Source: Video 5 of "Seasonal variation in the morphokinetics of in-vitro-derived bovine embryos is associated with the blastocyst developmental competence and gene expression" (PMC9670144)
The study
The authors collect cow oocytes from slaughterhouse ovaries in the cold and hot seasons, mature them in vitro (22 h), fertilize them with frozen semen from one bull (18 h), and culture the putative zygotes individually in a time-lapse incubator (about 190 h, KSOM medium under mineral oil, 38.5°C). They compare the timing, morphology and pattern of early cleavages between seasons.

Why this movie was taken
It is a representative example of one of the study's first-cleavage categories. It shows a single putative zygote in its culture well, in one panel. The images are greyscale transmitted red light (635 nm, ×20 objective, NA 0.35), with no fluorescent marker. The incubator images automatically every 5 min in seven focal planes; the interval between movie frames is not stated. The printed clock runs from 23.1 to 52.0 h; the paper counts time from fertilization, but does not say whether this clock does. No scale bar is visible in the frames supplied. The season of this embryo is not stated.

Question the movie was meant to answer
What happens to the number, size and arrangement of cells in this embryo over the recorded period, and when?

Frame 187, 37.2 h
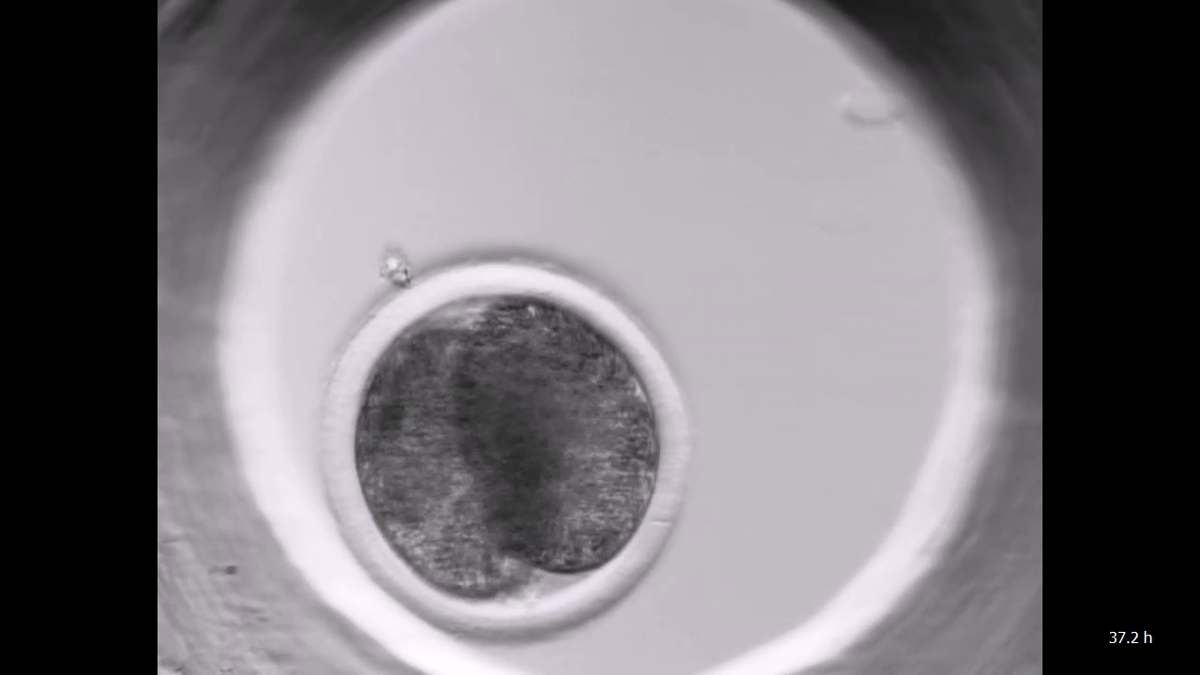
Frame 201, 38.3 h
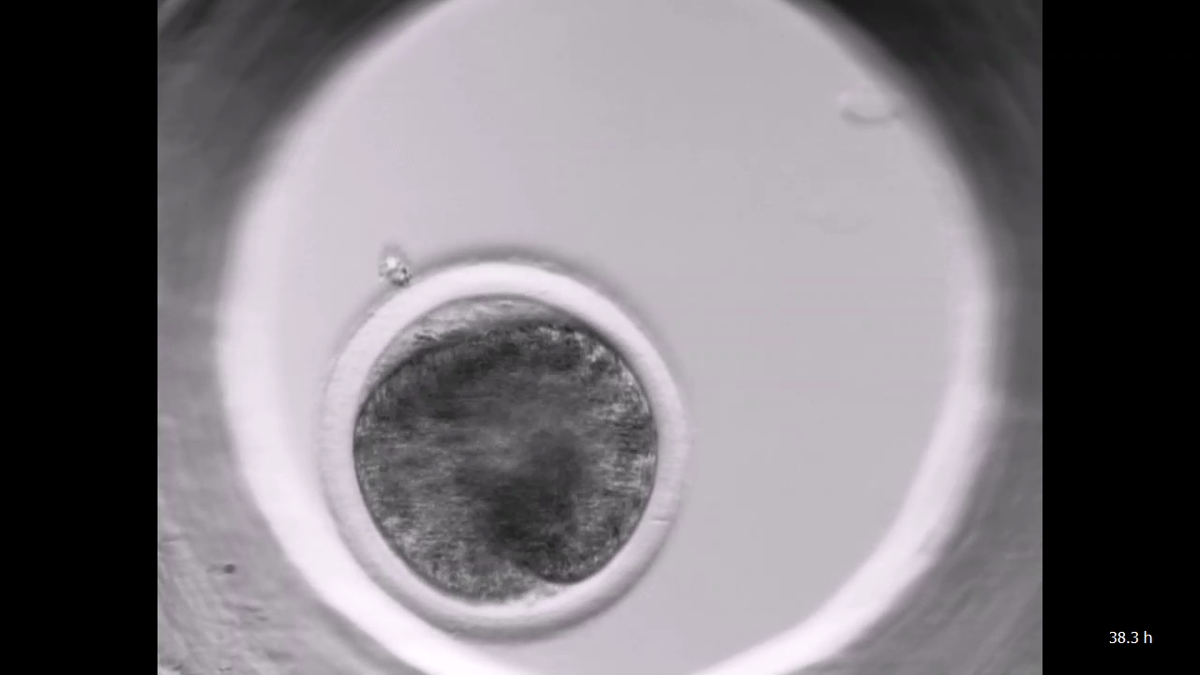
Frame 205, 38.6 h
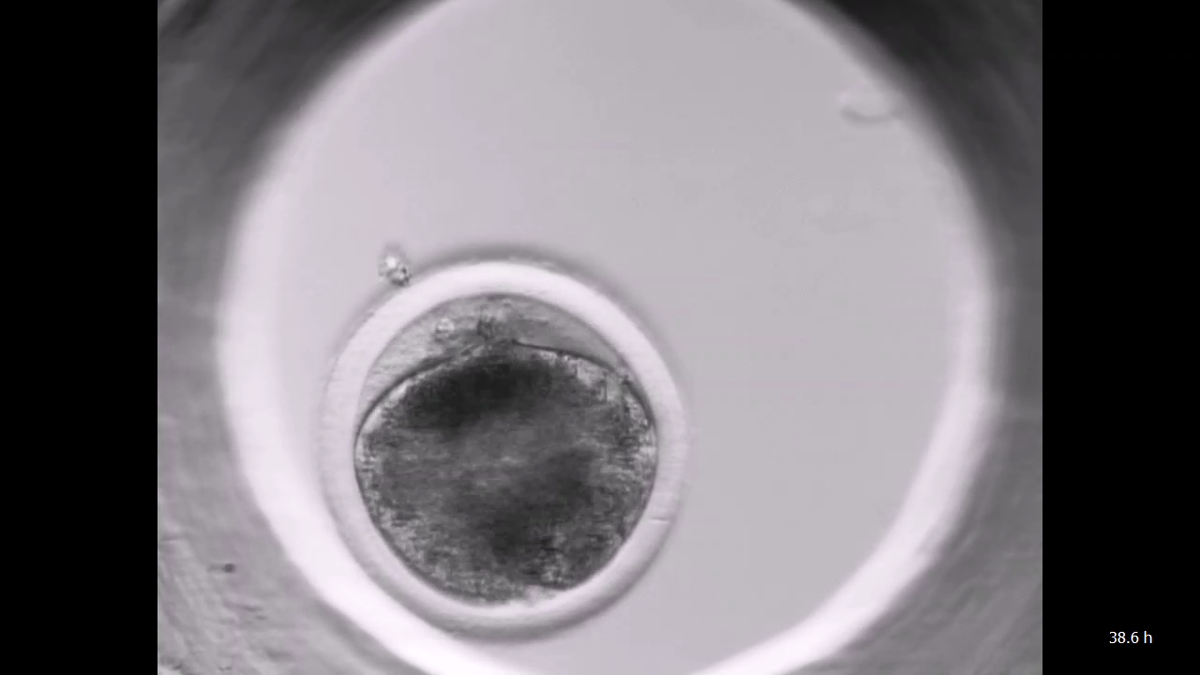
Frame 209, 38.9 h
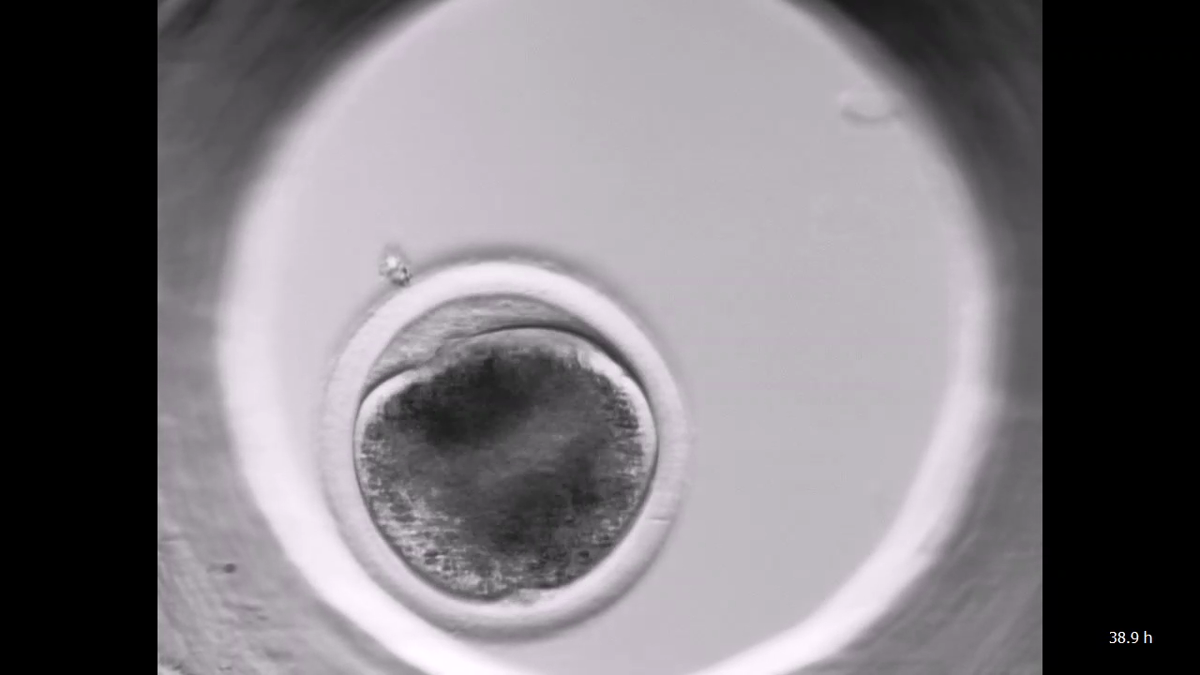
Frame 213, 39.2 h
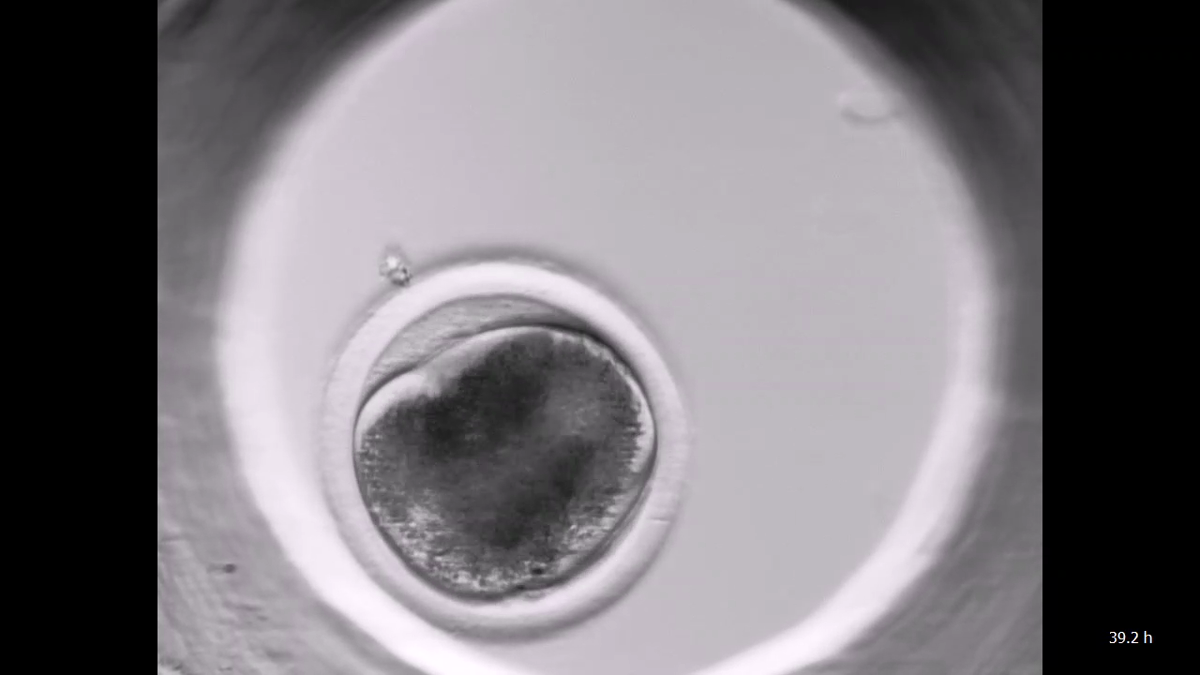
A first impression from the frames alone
Two-lobe embryo returns to one outline, losing its boundary from one end to the other around the expected second mitosis. Seen: after more than ten hours as two lobes, the notch opposite the grainy material flattens into one arc by about 38.0 h. The surface then retracts (38.0-38.6 h), and the cleft beside the grainy material fades by about 39.2 h. A corner and shallow cleft briefly return near the first site and smooth out by about 39.5 h. Known: cleavage reversal occurs in bovine embryos, and the interval from the first furrow is close to a normal second cycle. Inference: the first end flattens before the strong contraction, so that contraction may not start the loss. Mitotic-entry changes in adhesion or bridge stability could open one end first, and rounding could finish the job. Fusion of complete cells and reopening of an incomplete division both remain possible.

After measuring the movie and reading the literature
Two-celled cow embryo becomes one cell again
One cow embryo that had looked two-celled for over ten hours lost the divide between its halves at about the time its next division was due, with the divide fading earlier at some levels than at others.

First, what could not be tested: one focal plane, no membrane, bridge or DNA label, and one reversing embryo (1 of 1). Cause and mechanism are inferred.

Seen: the embryo furrows at 27.5 h and stays two-lobed for over ten hours. The lower notch holds at 25-31 px until 38.0 h and is gone by 39.2 h. The dark midline stripe, absent before cleavage, is gone by 38.5 h. The upper dip levels by eye at 37.9-38.0 h. Then the embryo draws in from 290 to about 266 px by 38.6 h. A shallow upper-left corner shows near 39 h and smooths by 39.5 h.

Did one end go first? Partly. The middle of the stripe fades steadily from about 37.1 h, roughly an hour before the embryo draws in, while the level below it holds until 38.0 h. That supports a start before the contraction. But the level just above the middle also held until about 37.9 h, the top and bottom levels are poor signals, and the upper notch could not be traced. The stripe is lipid-rich cytoplasm, which might move without a membrane opening. So a clean end-to-end wave is not shown.

Is it tied to the second mitosis? The timing fits: 10.6 h after the first furrow, at the paper's median second cleavage if the clocks match. Video 1, the one normal embryo timed, took about 9.0 h and kept its notches. Its diameter dipped only 2-3% at each division, against about 8% here, so the drawing-in is not by itself a sign of normal mitosis. None of four other movies reverses.

A roll stacking two cells is less likely. Zona and most flank patches barely move while the midline texture shifts, and the notch shrinks in place, though some patches moved further or lost correlation.

In mouse, two-cell blastomeres share a bridge for about 15 h. An unfinished division reopening is therefore plausible, but fusion of sealed cells fits equally well.

The source paper presents this embryo as its reverse-cleavage example and reports no blastocysts from the class. Related bovine and human papers describe the same class. New here is only the timing and uneven fading in one embryo. Figure 3A labels the one-cell image 33:50, yet the movie shows two lobes at that clock time. Labelled membrane and chromatin in new embryos would decide.

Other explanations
1. Fusion of two sealed cells: the authors' wording; fits all images; about 35%. 2. Roll stacking two cells along the view axis: about 12%. Test run: over f195-f203 the midline patch shifts down up to 12 px per sample (the edge of the search), while left, right and lower patches mostly move 0-6 px and the zona 0; so there is no common rigid motion, and the notch shrinks in place. Against this test: left patch reaches 8-12 px at f201-f203, upper patches hit the search edge, correlation falls to 0.51-0.56 at the top at f195-f197, so a tumble with texture change is not fully excluded. The Y-shaped dark core after 42 h could be overlap or lipid. 3. Focus or imaging artefact: under 5%; zona patches correlate 0.96-1.00 across f187-f221 and the one-cell outline lasts 13 h. 4. One-end-first order only apparent, as the upper gap was filling for hours and the stripe bands are not in sequence: about 50%. 5. Contraction drives the loss: weakened by the early fade of the middle stripe, but it fits the lower notch. 6. The corner at f209-f213 is an abortive second furrow, not the old cleft: undecided.

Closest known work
Nearest: PMC9670144 itself (opened): the same embryo, called reverse cleavage; left over as new is only the dating to the second-division window and the uneven fading. PMC9604948 (passages read): same group, bovine, 'most likely due to blastomeres fusion or cytokinesis failure'. PMC10036495 (passages read): bovine, 5 of 313 cleaved zygotes, complete division then refusion, with a movie I could not view, so the same order may be visible there. PMC13256426 (passages read): bovine, 'fuse or fail to separate'. PMC9356443 (passages read): human, refusion, mechanism uncertain. PMC8843819 (passages read): mouse, open bridge about 15 h, no reversal. PMC5945782 (passages read): bovine live chromatin, abnormal cytokinesis at first cleavage 8.1%, not a late reversal.

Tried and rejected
Polar unwrap with a wrong centre, discarded. Threshold notch depths too noisy; only diameter used. Outline tracer fails at the upper gap. Light-band measure at the upper partition drifted. Searches for boundary loss tied to next mitosis found no direct report; limited to titles and abstracts. My earlier statement that the lead was only 1-2 samples is corrected for the middle stripe (about 1 h) but still holds for the upper notch by eye. My earlier likening of the retraction to a normal division is narrowed: the control dips less.

